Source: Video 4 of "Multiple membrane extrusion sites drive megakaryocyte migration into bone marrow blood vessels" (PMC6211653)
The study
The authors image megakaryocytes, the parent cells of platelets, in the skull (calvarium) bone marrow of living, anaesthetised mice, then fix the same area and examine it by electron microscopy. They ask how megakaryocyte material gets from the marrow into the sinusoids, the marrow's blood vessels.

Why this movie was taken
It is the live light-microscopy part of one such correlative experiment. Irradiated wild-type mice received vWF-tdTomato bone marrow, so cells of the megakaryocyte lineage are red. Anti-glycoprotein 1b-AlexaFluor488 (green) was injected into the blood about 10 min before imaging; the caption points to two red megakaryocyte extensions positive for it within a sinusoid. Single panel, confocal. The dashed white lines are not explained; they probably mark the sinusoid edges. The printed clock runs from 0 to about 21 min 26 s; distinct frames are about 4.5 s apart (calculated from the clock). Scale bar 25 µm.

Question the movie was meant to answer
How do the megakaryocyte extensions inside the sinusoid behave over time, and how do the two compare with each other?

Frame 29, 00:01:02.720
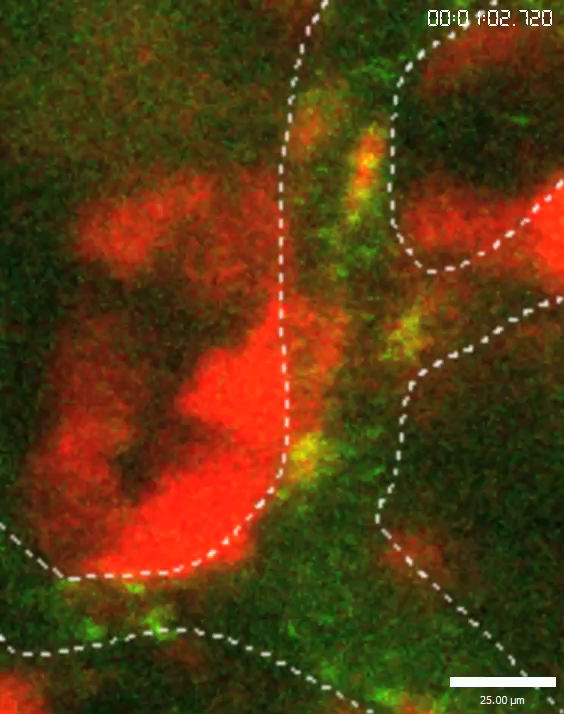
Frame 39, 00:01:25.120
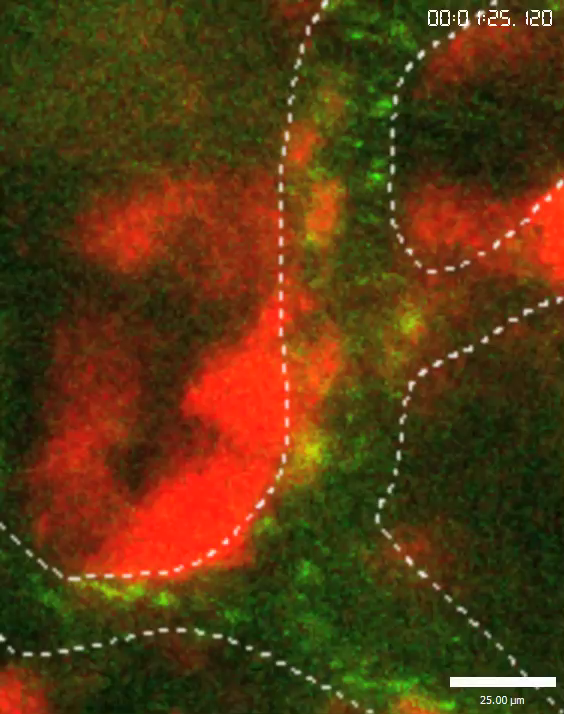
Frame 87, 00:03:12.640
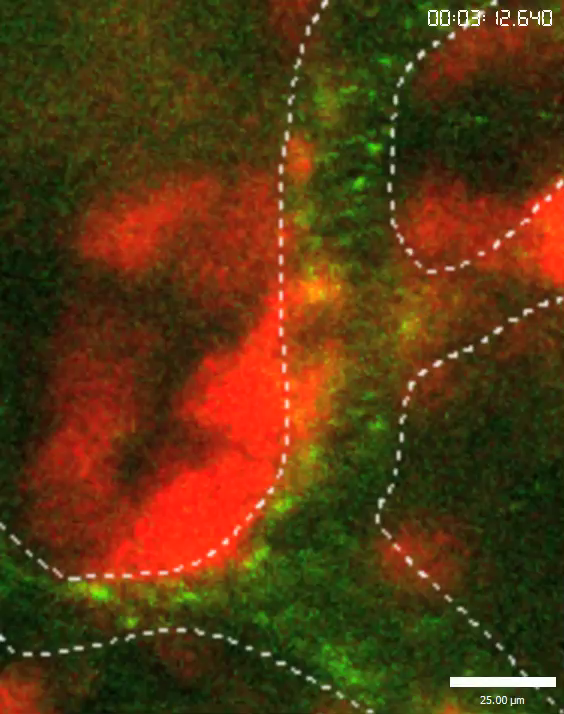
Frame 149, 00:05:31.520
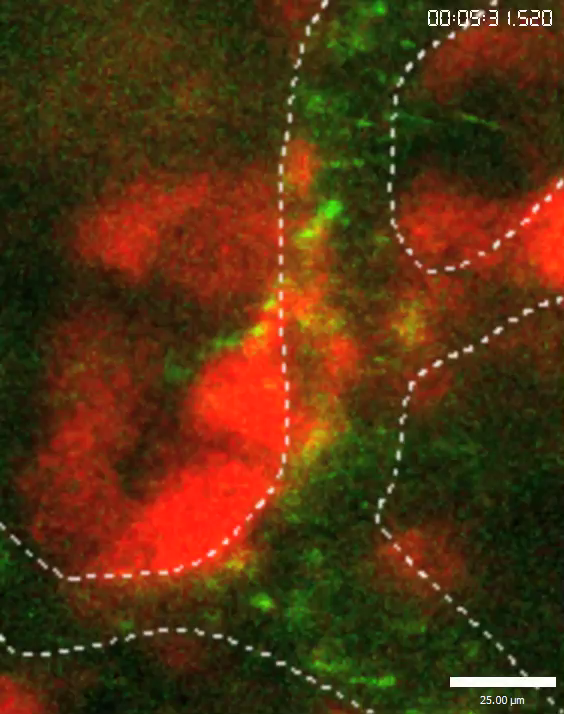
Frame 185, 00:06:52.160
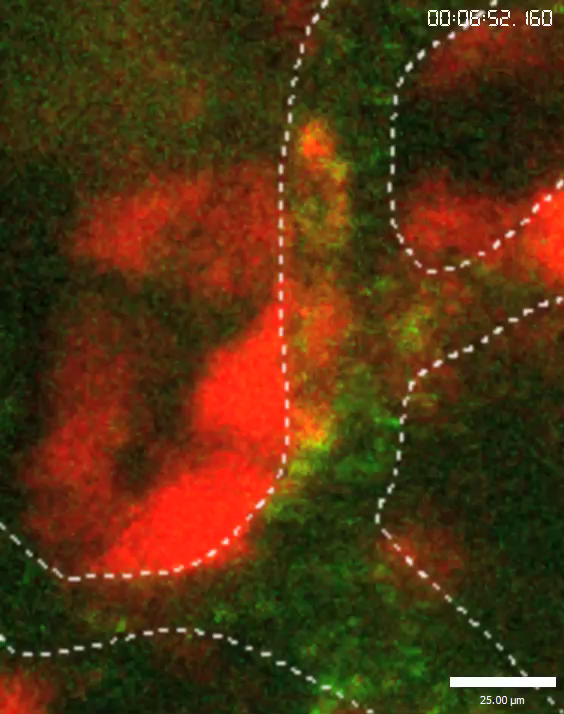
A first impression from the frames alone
The long process stays doubled back on its base for about three minutes, then reopens in the original direction. Seen: the rod far along the lumen folds toward the bulge by about 01:50 and a rounded end stays there. A strand reaches along the wall again only around 05:31, and the process later extends about 65-70 µm (13:01-14:02). GP1b speckles keep changing beside it throughout. Established: a passive tether in steady one-way flow should trail downstream. Inference: the fold needs slack or reversed local flow (the site is beside a sinusoid junction), a sticky contact holding the end to its base, or active bending, since sliding microtubules bend proplatelets in culture. The notes attribute the motion to flow, but flow direction was never measured.

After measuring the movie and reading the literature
Long megakaryocyte arm withdraws, waits, then re-extends
Once in this movie, a long arm of a platelet-making cell withdrew toward its base inside a marrow vessel, fading from view as it went, stayed short for about three minutes and grew out again in the same direction; a fold was not seen but cannot be excluded in one optical section.

No z-stack or readable flow exists for this movie, so neither a fold nor its cause can be settled. What follows is one event in one arm.

The event is real. For the first minute a bright rod of megakaryocyte material lies far along the sinusoid. It then moves toward the base of the long arm and can be followed for about 24 µm, until 1:43. By two minutes only a rounded lobe remains on the bulge. It stays until just before five minutes; then a strand climbs the wall, reaches the knob by about 6:30, and a free arm is back by 7:48. Drift and repeated frames do not explain it.

The word 'fold' is not supported. In 12 of 12 fits between frames 25 and 47 the rod stays within 22 degrees of the vessel axis, and no hairpin appears at the bulge. The fit does pick up a slanted tip later in the movie. But the last approach is hidden in the bulge, so a late fold remains possible. The rod's length, area and brightness halve while its width hardly changes, which points to part of it leaving the 3-4 µm section, not to contraction alone. The fall in lumen red agrees, but red is as low late in the movie with the arm out, so that is weak evidence. The early arch that looks like a hairpin is at the far end, and the authors mark its sides as two extensions, from cells M1 and M2.

A passive arm should trail downstream, and Fig 3A marks flow as upward, so the arm did move upstream. This does not show adhesion or bending. Platelet number and shape in the lower lumen are unchanged, against a long flow stop, but direction cannot be read at 2.24 s per frame. The neighbouring knob moves the same way at both turning points, hinting at a shared cause; over 300 frames the two are uncorrelated, in line with the authors' statement.

The paper already says both extensions protrude and retract without coordination, infers that flow alone is not responsible, and prints the high, low and high-again positions. Its EM source image and Fig S2 add no time course. What is left is rough timing: about a minute to withdraw, about three minutes short, one to three minutes to regrow. Volume imaging with line scans of the injected dextran would settle geometry and flow.

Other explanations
1. Rod mainly swung or tilted out of plane: about 30%. For: peak and area halve, width constant; upper red lost exceeds bulge gain; EM shows the M2 arm pointing elsewhere once flow stopped. Against: continuous movement toward the base, with the bulge end also shifting.
2. True fold-back held by a sticky contact (first reader): about 12%. For: rounded lobe on the bulge; slack loops and a slanted tip at other times; the last approach after frame 47 is unresolved. Against: no rotation in frames 25-47, little added red on the bulge.
3. Other geometry or artefact: about 3%. Drift and repeated frames are excluded.
Driver, separate from geometry: flow drop or reversal, cannot tell. For: the M1 knob moves about 50 px upstream at 0:20-1:25 and rises at 5:30-6:10, with M2. Against: GP1b speckle number (12.1, 11.2, 12.2, 13.1 per frame) and shape in the lower lumen do not change, arguing against long stasis; no long-range coordination. Speckles are too fast at 2.24 s for direction, so reversal would be missed. Active microtubule bending: no evidence here; the paper finds unbundled microtubules in large protrusions.

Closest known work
PMC6211653 (source, opened) is the nearest: same event, described as protrusion and retraction and drawn at 0:00, 2:21 and 7:00. Left as new: only approximate kinetics of one event. PMC6194603 (opened): cites dynein-dependent microtubule sliding and distal microtubule coiling in proplatelets, and retraction with drugs in culture; not in vessels. PMC5884538 (opened, passages): engineered perfused vessels; no fold and re-extension in the passages read. PMC10572188 (opened, passages): in vivo fetal thrombopoiesis; nothing relevant on retraction or shear in the passage returned. PMC8063926 and PMC5481742 (abstracts only): transendothelial protrusion. In vivo studies of proplatelet pauses and retractions that I recall were not retrieved and so not tested.

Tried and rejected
Spatiotemporal correlation of GP1b speckles for flow direction: no peak above noise in free lumen; label lying with the process gave lag-1 peaks of 0.055-0.095 after 7 min, so slow label is detected but passing platelets are not. Speckle elongation as a reversal cue: flat in the lower lumen, confounded by the process in the upper lumen. Knob-rod correlation 0.82 over frames 1-50, but early knob tracking is contaminated by the arch; over frames 1-300 no correlation (-0.02 level, 0.09 velocity), so no common driver is established. Simple thresholds joined rod and arch (27 and 34 degrees at frames 9 and 17) or rod and wall (frame 45 on), so I repeated the shape fit after subtraction; that reference is the short state itself, so the rod must vanish as it becomes part of that state. Automatic strand-top detection was unreliable; kymographs were used.

